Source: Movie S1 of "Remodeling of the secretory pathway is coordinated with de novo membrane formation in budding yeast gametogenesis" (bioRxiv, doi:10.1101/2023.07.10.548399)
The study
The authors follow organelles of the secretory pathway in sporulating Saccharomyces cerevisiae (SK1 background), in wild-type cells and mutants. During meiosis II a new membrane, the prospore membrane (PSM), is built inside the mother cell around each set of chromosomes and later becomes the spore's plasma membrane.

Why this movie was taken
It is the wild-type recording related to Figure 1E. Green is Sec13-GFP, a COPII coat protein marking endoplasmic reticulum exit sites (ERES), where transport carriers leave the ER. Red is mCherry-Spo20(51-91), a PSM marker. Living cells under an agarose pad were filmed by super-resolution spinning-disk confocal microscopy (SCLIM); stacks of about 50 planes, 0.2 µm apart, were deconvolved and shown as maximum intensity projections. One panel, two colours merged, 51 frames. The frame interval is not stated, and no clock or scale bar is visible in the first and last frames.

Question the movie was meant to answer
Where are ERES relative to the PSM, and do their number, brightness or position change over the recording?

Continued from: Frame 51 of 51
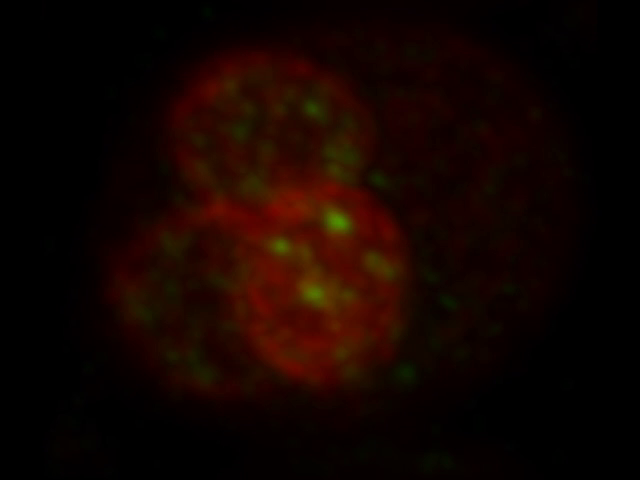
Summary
COPII coats load cargo and lipid into carriers at ERES. By known routes, these feed the Golgi and then the vesicles that build each PSM. Times are frame numbers because the interval is unknown. At frame 1, Spo20(51-91) marked two probable nascent PSMs, while the brightest Sec13 sites lay elsewhere in the mother cell. By frames 6 to 8 the PSMs were swelling and the probe's cytoplasmic haze faded onto them, while Sec13 sites became few and faint. By frame 9 three PSMs were ring- or cup-shaped, each with a Sec13 site inside its outline. Between frames 11 and 25 they enlarged and gained sites, while Sec13 outside thinned; the last prominent outside ERES was gone by frame 25. From about frame 27 the PSMs packed together. A fourth was hinted at from frame 21, showed as a separate lobe around frame 30 and as a round body over a longer one at frames 43 to 44. By frame 51 three rounded, probably closed compartments were in view, each with several ERES. Sites brightened, split or vanished within a few frames, though rotation, overlap and blur contributed.

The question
The movie answers position clearly and number fairly well. ERES begin mainly away from the PSMs and end almost wholly inside. At one fixed threshold, detectable sites outside fall from about 15 (frame 2) to 3 (frame 9) and none (frames 25 to 31). Those inside rise from almost none to about 5 (frame 9), 11 (frame 19) and 17 to 25 (frames 25 to 31). Projection makes these minimum counts. Mean Sec13 inside the outlines stays roughly constant as their area triples between frames 10 and 31, so Sec13 accumulates in step with spore size; outside, the mean halves. Single-site brightness fluctuates. The fall in total signal after frame 34 affects both markers, so it is not evidence of COPII loss. In the paper's gip1∆ movie, bright sites remain outside while smaller PSMs stay nearly empty, so the wild-type pattern is not just overlap. Earlier work reports that Gip1-Glc7 is required for ERES to be regenerated within developing spores [PMC10890087]. This movie alone cannot separate capture from disassembly outside with assembly inside, and nuclear pores could add faint signal.

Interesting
First, site number dips around frames 6 to 8 before sites recur inside PSMs. Meiosis II may transiently disassemble COPII, as mitosis does in mammalian cells. I am moderately confident of the dip, because sites also thin and return, though outside, in the gip1∆ movie. Cortical ER collapse at anaphase II, between PSM initiation and closure [PMC8562846], could instead move the ER that carries ERES. Photoconvertible Sec13 with an ER marker and Sec16 could separate these.

Second, between frames 43 and 45 Spo20(51-91) falls by almost half on the PSMs while mother haze more than doubles and the total stays level. Probe is probably released from membrane facing the mother cytoplasm. The probe binds several anionic lipids [PMC4245137], so loss of acidic lipid or surface charge is one guess, and a change after closure another. The shift is well supported, its cause not. A closure marker and an independent phosphatidic acid probe would test it.

Third, separate PSMs (frame 19) turn, pack together (frame 29) and finish on one side of the mother. The mother's vacuole may exclude them, or the spindle may move them. The packing is fairly certain, its cause a guess. Actin seems dispensable for PSM extension and closure [PMC10890087], so vacuole and tubulin markers come first.

